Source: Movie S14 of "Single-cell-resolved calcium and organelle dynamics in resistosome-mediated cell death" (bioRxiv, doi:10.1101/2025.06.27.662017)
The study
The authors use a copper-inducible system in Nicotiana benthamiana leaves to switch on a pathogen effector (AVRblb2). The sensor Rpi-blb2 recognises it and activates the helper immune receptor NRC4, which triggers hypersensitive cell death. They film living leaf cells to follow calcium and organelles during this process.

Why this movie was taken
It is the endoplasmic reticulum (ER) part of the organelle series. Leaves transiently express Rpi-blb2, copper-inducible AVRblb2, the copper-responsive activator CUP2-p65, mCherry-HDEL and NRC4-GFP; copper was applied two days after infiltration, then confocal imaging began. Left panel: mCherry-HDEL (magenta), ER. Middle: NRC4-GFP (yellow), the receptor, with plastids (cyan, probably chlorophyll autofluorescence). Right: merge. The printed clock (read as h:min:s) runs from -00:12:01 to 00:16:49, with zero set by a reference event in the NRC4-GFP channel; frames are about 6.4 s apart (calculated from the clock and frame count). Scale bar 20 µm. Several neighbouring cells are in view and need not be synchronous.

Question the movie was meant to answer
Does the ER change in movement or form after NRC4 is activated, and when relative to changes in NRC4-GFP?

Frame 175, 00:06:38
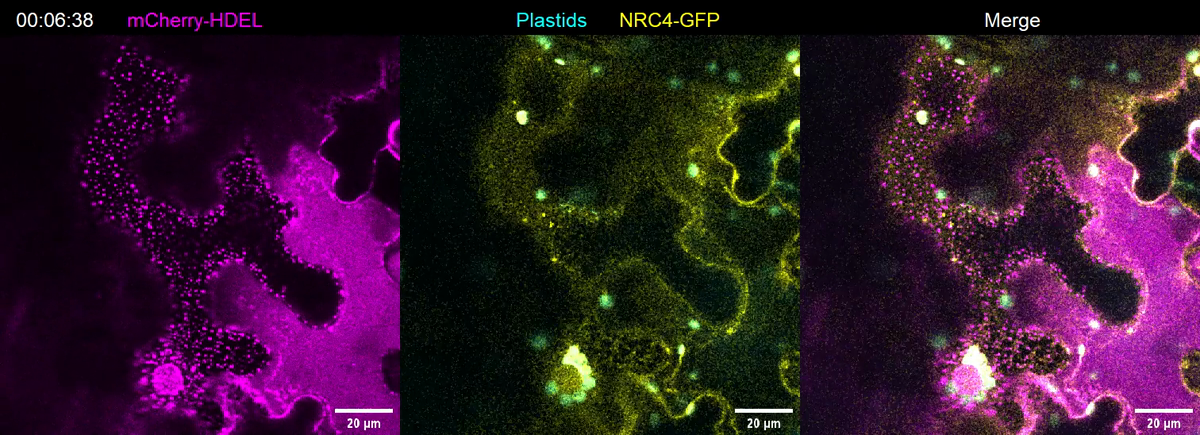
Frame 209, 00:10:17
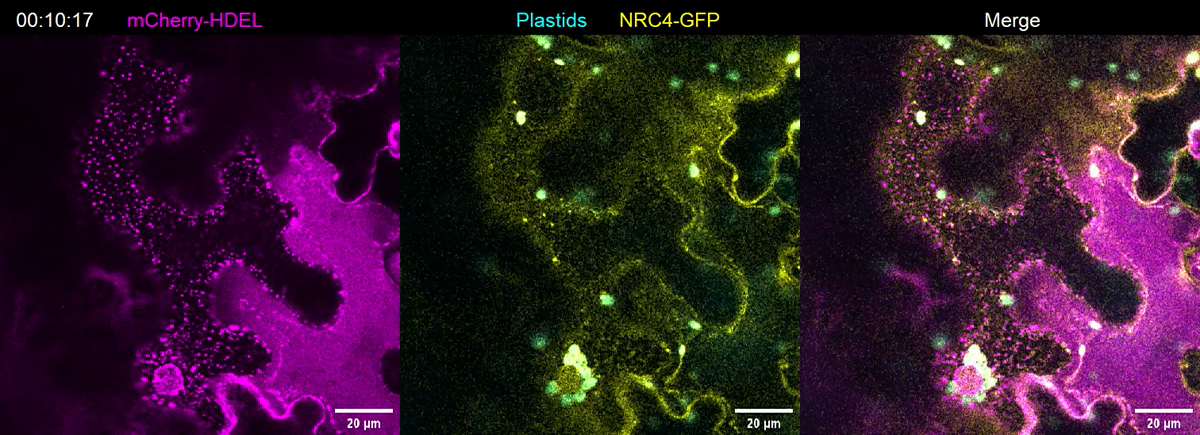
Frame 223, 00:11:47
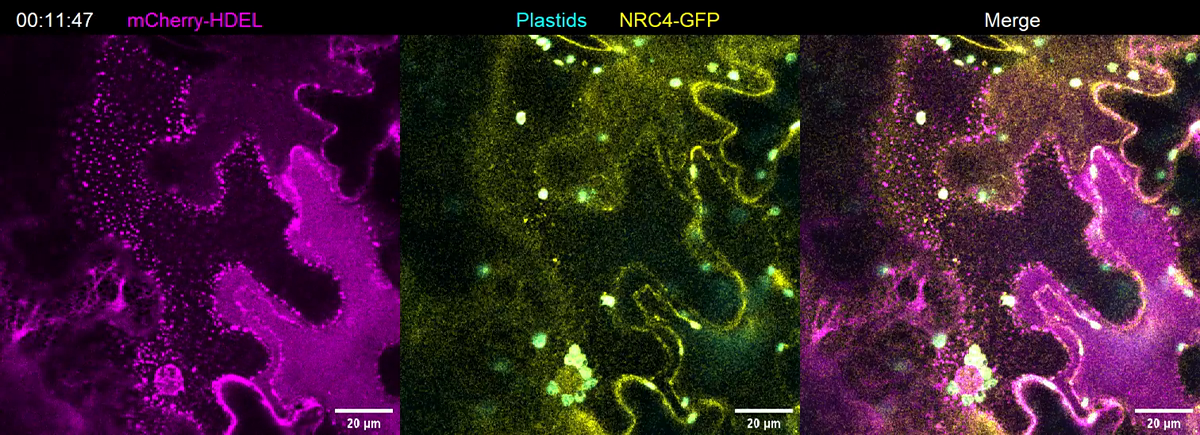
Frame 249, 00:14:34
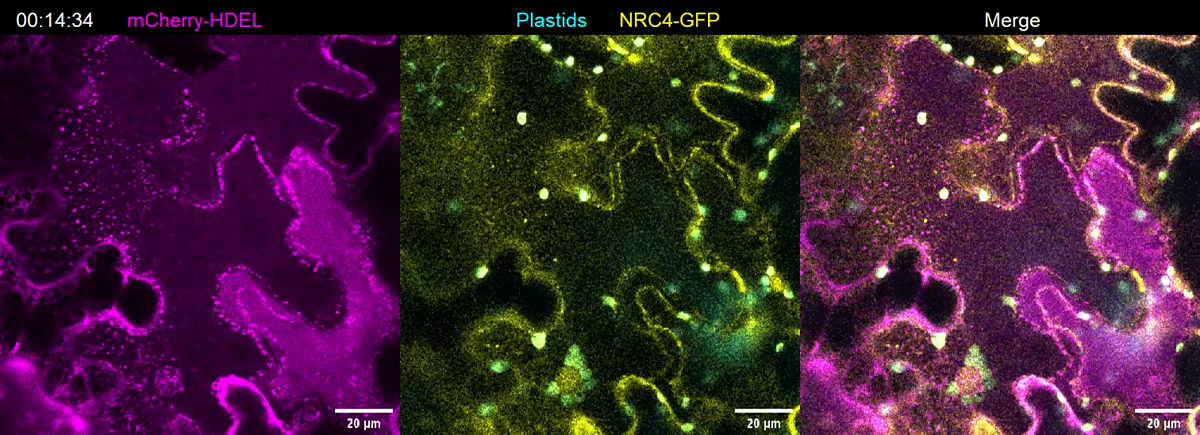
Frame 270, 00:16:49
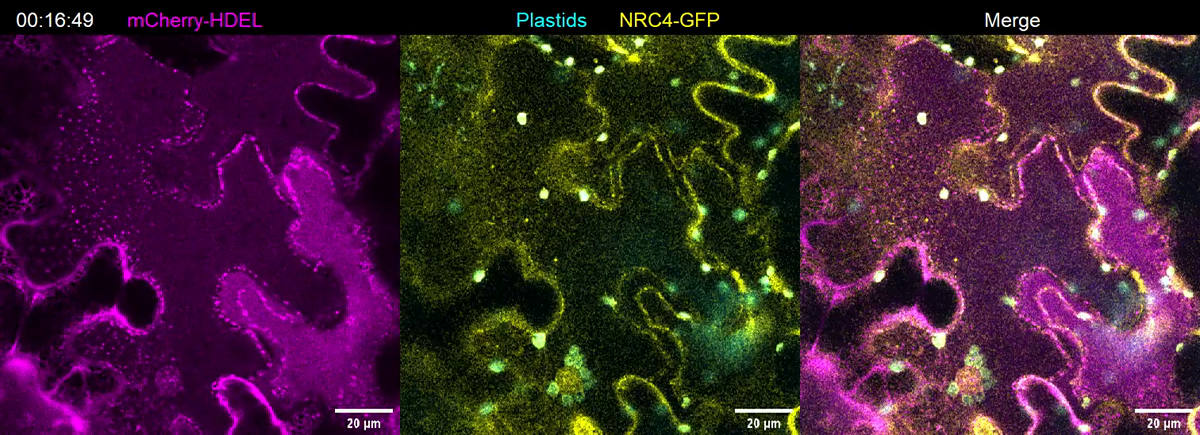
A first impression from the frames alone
A second contour inside the cell outline: possible protoplast withdrawal from the wall. From about 11:00 the neighbour's finger shows an outer boundary lined with ER-marker dots and, several micrometres inside it, a continuous inner contour carrying mCherry-HDEL and NRC4-GFP and ending near a plastid. mCherry haze lies on both sides. Parallel inner lines also appear in other lobes. The notes do not explain this. Inference: a shrunken protoplast or detached tonoplast may have pulled away from the wall, with leaked marker in the gap. The focus change after 11:00 could instead show a sloping wall or a cell layer below.

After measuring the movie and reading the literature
Dying leaf cell pulls away from its wall
In one neighbouring leaf cell the second outline is real: its contents were already creeping inward several micrometres before a focus change made the inner edge sharp, which fits the late peeling from the wall that the same paper already describes and measures.

What could not be tested comes first: this movie has no wall stain, plasma-membrane marker or z-stack, and my local drift controls failed. Separation from the wall is therefore inferred, in one cell.

Late in hypersensitive death a plant cell's living body peels off its wall. The first reader saw a second outline inside a haze-filled neighbour, suspected this, and noted that a focus change might explain it. The focus change makes the outline sharp, but the evidence favours a real withdrawal beneath it.

Nested outlines appear in 6 of 6 NRC4-GFP profiles across the finger and lower lobe. Gaps are about 8-10 µm at the tip and 3.5-6.4 µm elsewhere. Two comparison borders gave small double peaks too (1.8 and about 3 µm), so the narrowest gaps prove little. The outlines sharpen at frames 216-235, exactly when the plane changes.

Movement is visible before that. Beside the lower lobe, the neighbour's ER line, NRC4-GFP line and plastid move inward by about 3 µm from frame 54, slowing, while the facing NRC4-GFP line stays in place. At the tip an edge creeps inward from about frame 105 and meets the later contour. A tilted wall should not do this. Against this, a plastid elsewhere shifted 2.7 µm, and after refocus the outer line also moves at the lower lobe and top side, so the central cell may be withdrawing too or focus may still be settling.

The neighbour's ER is already in dots at frames 5-9, so it is further along than the central cell, as a late event requires.

The paper reports the event. Tonoplast and plasma membrane detach and retract; the distance is plotted to about 8 µm (Fig. 3B); two plasma-membrane proteins show it (Fig. S14); and Fig. 7D and Movie S23 show the same finger-shaped contour. Among four other movies opened, one shows it clearly; Movie S17 shows none on the line tested. The finding is sound but ordinary.

One lead is not described in the passages I read. The ER-lumen marker fills the neighbour around the time withdrawal starts. At the tip and top side it is equally bright in the gap and inside the contour (about 128 against 42 in the adjacent lobe), as if the detached layer were leaky. But at the lower lobe the space is dimmer (77-92 against 114-122), so I rate this at 0.15. Leakage with shrinkage is known from heat-killed tobacco cells (PMC8117276).

A z-stack with wall and plasma-membrane markers would settle which membranes moved.

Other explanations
1. Focus effect only (sloping wall or a lower cell layer): about 10%. For: sharpness coincides with refocus; outer lines also shift afterwards; controls show small double peaks. Against: two markers move laterally before refocus while the facing line does not.
2. Variant within the main reading: tonoplast and cytoplasm detached, plasma membrane left on the wall: about 25%, not separable here. Against: Fig. S14 shows two plasma-membrane proteins withdrawing in other cells.
3. Both cells withdraw from their shared wall in places: possible at the lower lobe, where the outer line moves after frame 235 and a darker slit lies between the lines. Not excluded.
4. Drift or splicing: about 2% (global shift <=0.1 px, no duplicates), but no working local control.
5. Ordinary plasmolysis from mounting: about 3%; no osmotic control exists in this movie.

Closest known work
Nearest: the source preprint (opened), same system and event with better markers; left over here is only one more cell, seen with an ER marker. PMC8117276 (passages opened): heat-killed tobacco BY-2 cells, irreversible detachment with early leakage of fluorescein; different trigger. PMC4802709 (passages opened): rice blast and wounding, vacuole shrinkage or rupture, dye held in the affected cell; no ER marker. Not opened, abstract only: PMC5853952, ER in living plasmolysed cells. PMC7604285: opened, but the search returned only references.

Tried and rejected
Onset at frame 216 as a biological event: rejected, it is refocus. Static plastid as drift control: failed, it moved about 2.7 µm. Regional drift and multi-point haze test: script error, no result. Timing of haze entering the gap: not readable in the shallow plane. Earlier statement that the central cell shows no withdrawal by the end: withdrawn, since its line shifts after frame 235. No calls remained to rerun the failed tests.

